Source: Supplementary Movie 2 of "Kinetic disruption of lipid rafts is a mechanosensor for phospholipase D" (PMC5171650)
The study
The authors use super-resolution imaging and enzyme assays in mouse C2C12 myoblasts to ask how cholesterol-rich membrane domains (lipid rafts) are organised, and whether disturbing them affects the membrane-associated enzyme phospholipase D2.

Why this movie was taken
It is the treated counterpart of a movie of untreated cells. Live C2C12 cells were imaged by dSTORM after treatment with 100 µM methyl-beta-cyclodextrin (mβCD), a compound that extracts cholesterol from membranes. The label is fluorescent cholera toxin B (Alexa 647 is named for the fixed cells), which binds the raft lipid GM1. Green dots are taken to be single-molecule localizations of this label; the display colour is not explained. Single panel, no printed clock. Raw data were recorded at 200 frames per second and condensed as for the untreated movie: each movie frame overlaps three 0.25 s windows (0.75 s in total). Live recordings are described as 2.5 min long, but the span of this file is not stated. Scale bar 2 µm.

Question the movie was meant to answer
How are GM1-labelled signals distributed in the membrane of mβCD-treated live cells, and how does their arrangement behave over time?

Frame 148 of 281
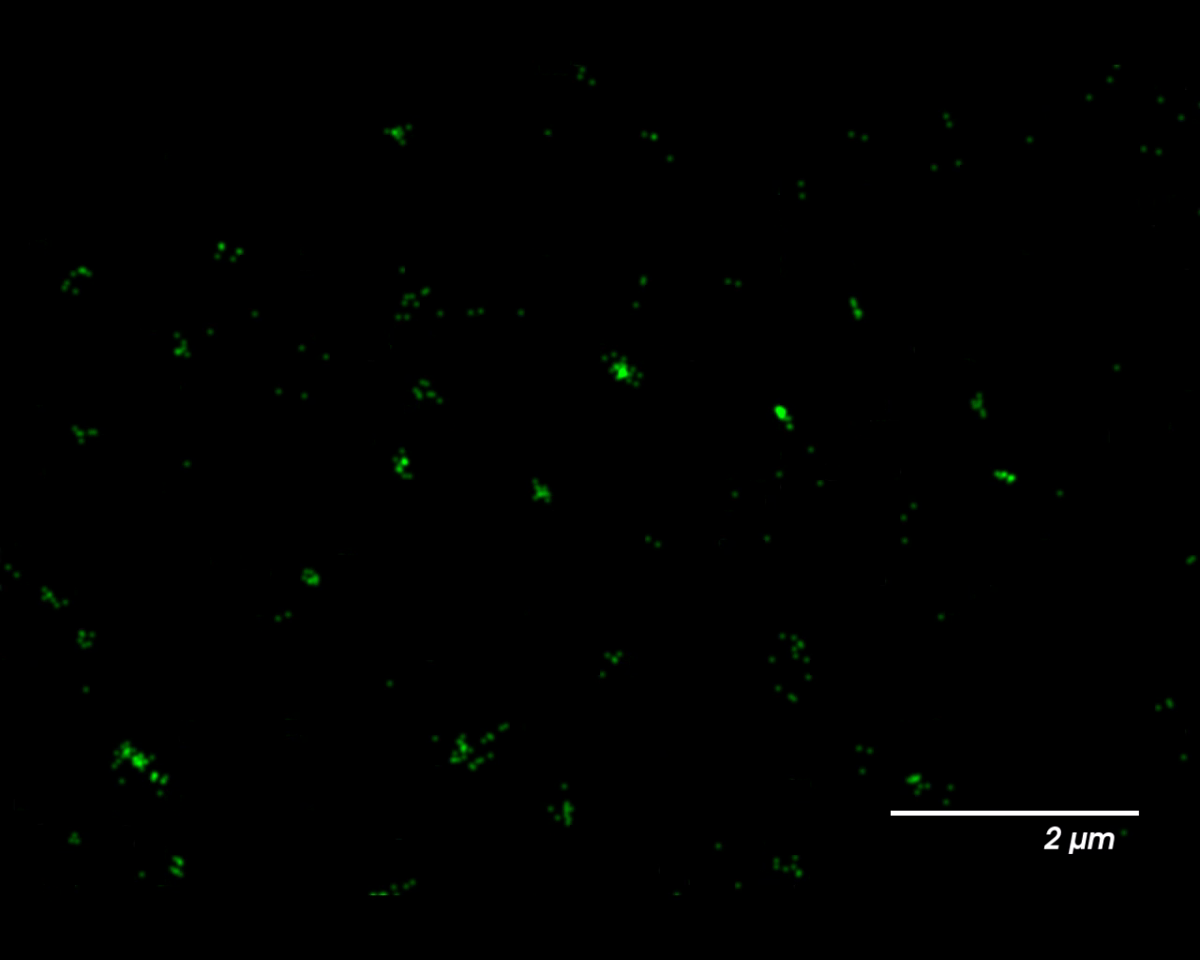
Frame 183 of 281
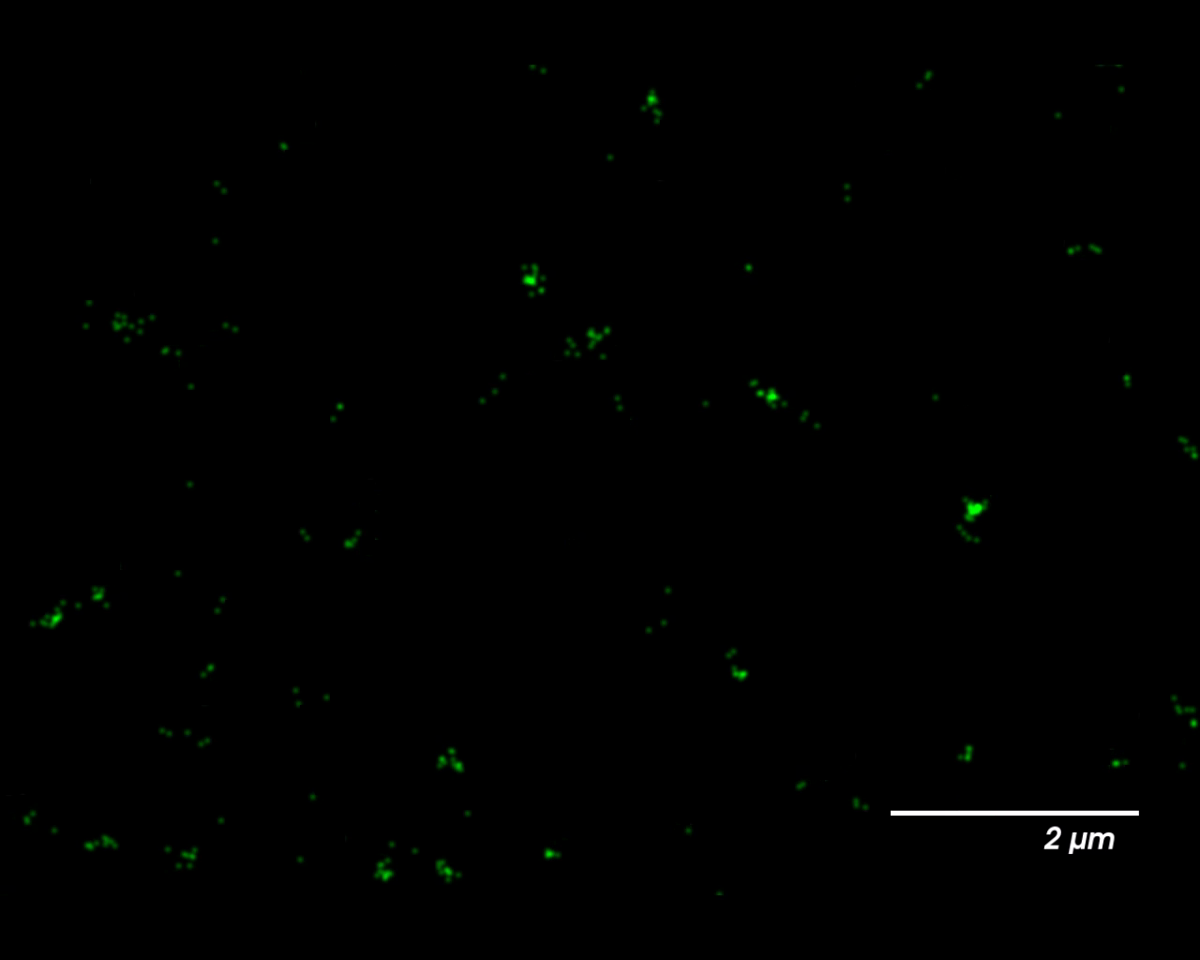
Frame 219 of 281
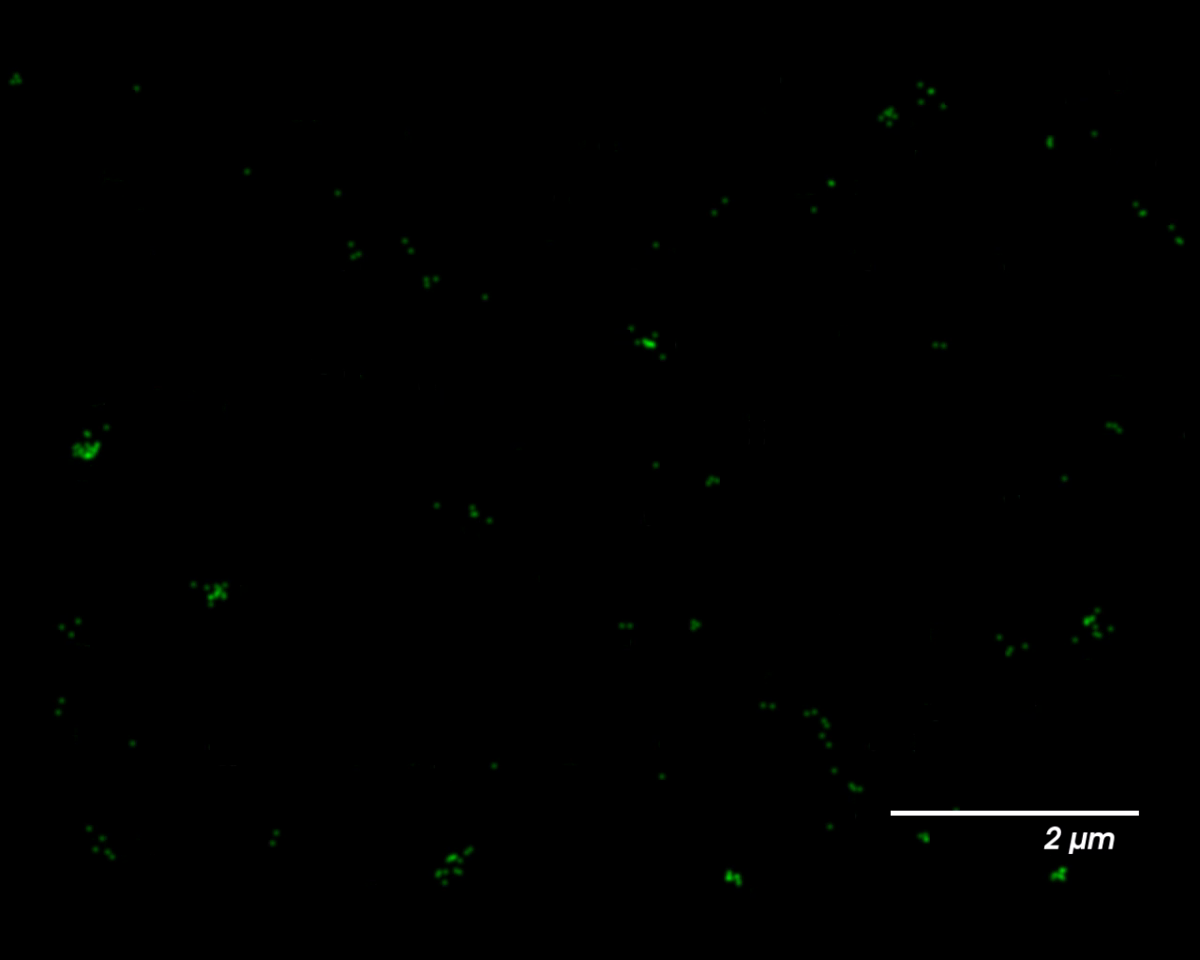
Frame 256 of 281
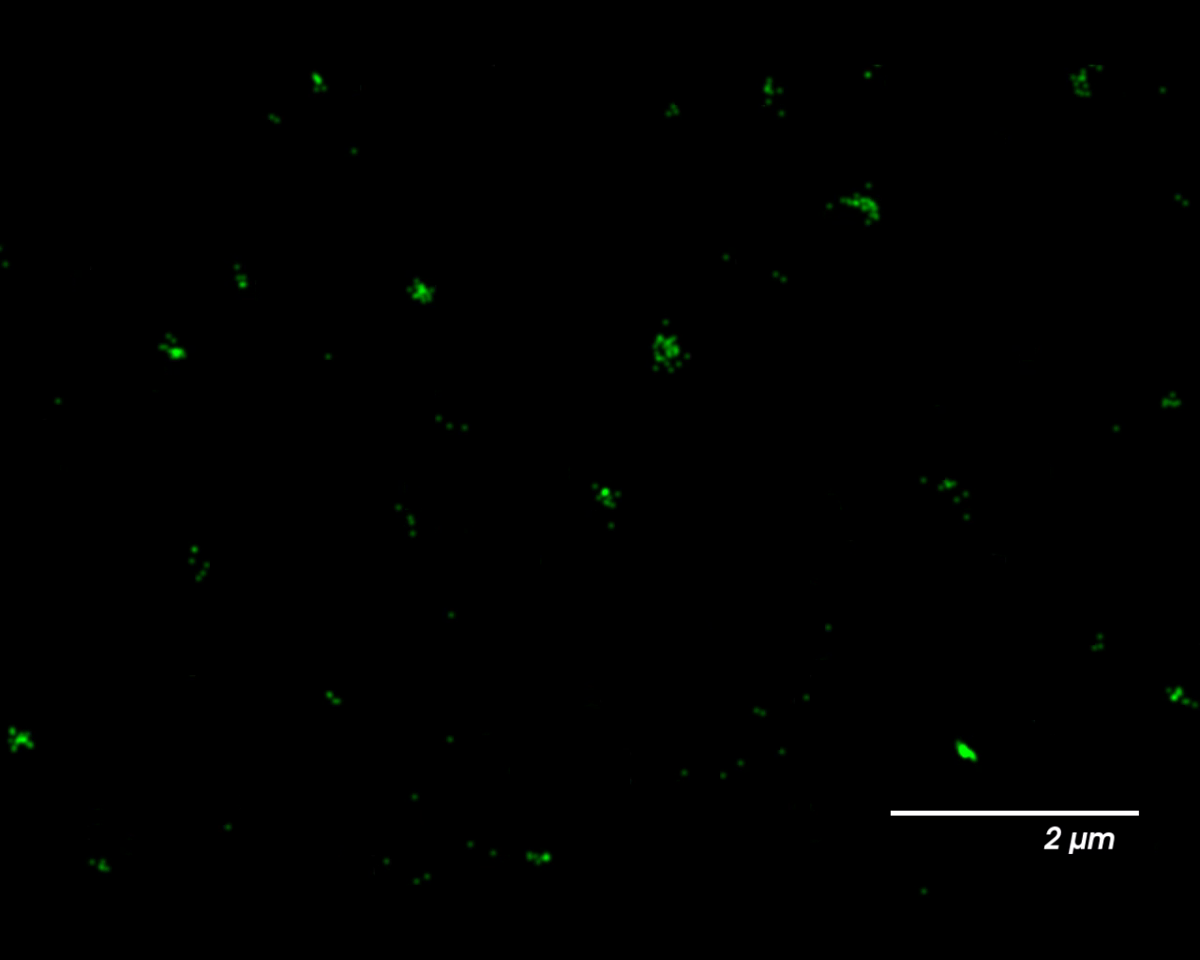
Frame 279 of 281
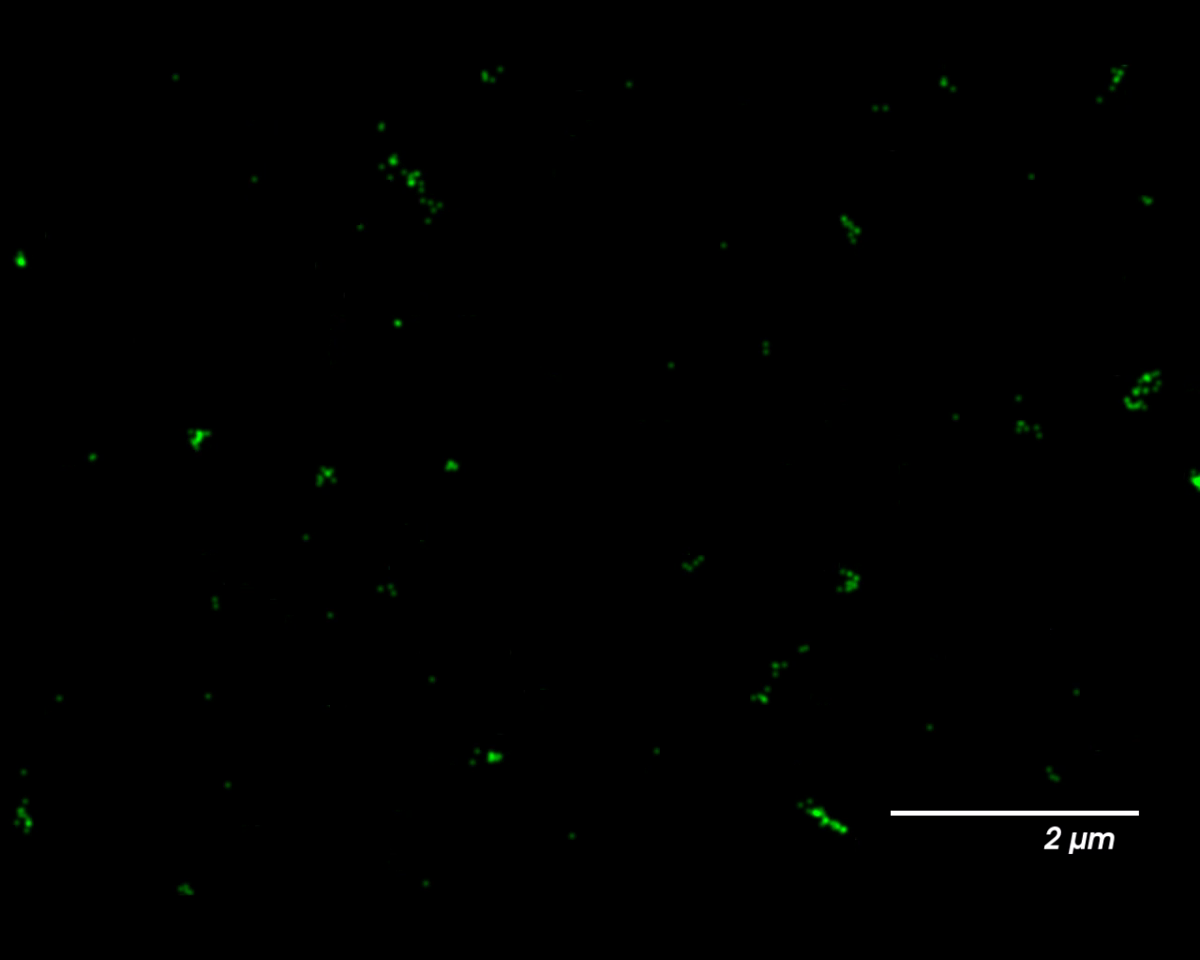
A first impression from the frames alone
As label runs out, some surviving groups remain very dense instead of all dimming together. Seen: the field becomes sparse, yet isolated spots remain about as dense as early ones, for example the three spots of frame 207, two in frame 215 and the left and lower-left spots of frame 239. Notes: localizations fall about fourfold. Inference: if each cluster were a raft holding many labelled toxins, bleaching should thin all clusters gradually. Loss of whole groups with intact survivors fits clusters made by one or a few repeatedly blinking toxins, so the movie may show confinement of single complexes rather than lipid assemblies. Established: one dye can give many localizations, and cholera toxin B is pentavalent.

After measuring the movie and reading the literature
Late dense dots are mostly brief flashes
As the label fades in this one movie of a cholesterol-depleted cell, 49 of 55 late dense dots were dark within four images before and after, so they are mostly brief flashes and not long-lived survivors; whether each flash is a single labelled toxin was not tested.

The decisive tests, two-colour toxin and isolated toxin on glass, cannot be run on this movie. What follows is about timing and counts, not molecular identity.

The movie shows labelled cholera toxin on a muscle precursor cell after cholesterol extraction. The first reader saw the field empty while some dots stayed dense, and proposed single blinking toxins in place of rafts.

The label does run out. Localizations per distinct image fall about 3.3-fold and clusters 2.7-fold, but content per cluster only 1.5-fold. Random thinning of early images predicts smaller clusters than seen, and whole-cluster loss predicts larger ones. The truth lies between. The densest class falls about twelvefold, so 'as dense as before' holds only for picked spots, helped by clipping.

The dots are mostly not survivors. Of 55 late dense episodes, 49 were dark within four images on both sides and none stood on a continuously occupied site. The left spot of frame 239 appears where there was nothing, lasts three images and goes. Most random late sites are dark too, so the fair comparison is with early images thinned to equal density: at ten or more localizations, 83 of 90 late episodes were brief against 37 percent. With a 500 nm circle 35 of 49 remain brief, so part of the disappearance is movement. Brief episodes also occur early, 38 of 92.

Clusters also stop near 50 localizations, at every linking distance in the treated movie; the untreated movie reaches 63 at the widest linking. Simulation shows that clipping does not produce this for broad clusters. I infer one localization per camera frame over 50 camera frames. This conflicts with the stated 0.75 s window and would also arise in a crowded spot.

These facts suit one or very few lit dyes per late episode. They do not show that a dot is one toxin complex. A larger group whose dyes are nearly all bleached would flash as well, and the gradual shift towards briefness as label fades, together with persistent early sites, favours several toxins per place at the start. Domains dispersing within a second are also open.

In the untreated movie 44 of 70 late episodes were brief. With one movie per condition, I claim no drug effect.

The paper reads clusters as rafts assembling and dispersing and does not plot content over time or correct repeated localization. Veatch 2012 established that repeated localization imitates clustering, so this is a new case of a known problem.

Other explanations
1. Places with many toxins whose dyes are mostly bleached, the last ones flashing: same traces, and fits the gradual shift to brevity and mild early enrichment of late sites. Against: half or more of the picked late sites were near empty in the first images. About 25%; the main rival.
2. Domains that assemble and disperse in under a second, or leave by fast motion or focus: fits on-off traces; the 500 nm result (35 of 49) shows motion explains part. About 20%.
3. Uniform dimming of stable clusters: rejected as sole account in the late treated movie. The test assumes localizations are lost independently, which crowding limits could break early on. Under 10%.
4. Pure whole-cluster loss, as first proposed: overpredicts late content (1.78 v 0.79 of >=25).
5. Stage shake or drift: 14 of 93 images show shared cluster orientation at p<0.05 (about 5 expected), frame 256 p 0.005, frame 207 p 0.059. May stretch spots; cannot make isolated flashes.
6. Display: clipping makes unlike densities look equal and explains part of the first impression; repeated frames were removed.

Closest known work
Nearest opened: PMC3288038 (Veatch 2012), apparent dSTORM clustering of IgE receptor dominated by over-counting of labels on single complexes, shown with two colours. Same principle; different receptor, fixed cells. Left as new: only the measured briefness and the near-50 size edge in this particular live raft movie.
PMC7060173 (opened): blinking alone gives clusters; two-colour test. It cites Annibale 2011 and Baumgart 2016 (label-density variation), not opened.
PMC4467025 (opened): live two-colour localization, with cholera toxin B in isolated vesicles; comparing localizations from different times can mislead.
PMC3325267 (opened): cholera toxin B diffusion is slow and confined by actin and ATP-dependent barriers, so brief confinement of one complex is plausible.
PMC10942622 (opened): same group, 2024, discusses overcounting for fixed cells; does not revisit this movie in the passages read.
PMC3520911, PMC7536177: abstracts only.

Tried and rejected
Control fit timed out once, then finished by a faster version. Clipping as the cause of the size edge: not supported at 75 nm spread or more, though compact clusters are strongly undercounted. Linking distance as the cause: edge stays at 48-51 in the treated movie, but blurs to 63 in the control at 100 nm. Sparse sampling as the cause of briefness: rejected against thinned early images. Motion as the cause: wider radius leaves mean late signal at lag 3 nearly unchanged (1.7 v 2.3) but reduces brief episodes from 47 of 52 to 35 of 49, so motion contributes. Shared orientation: weak excess only.

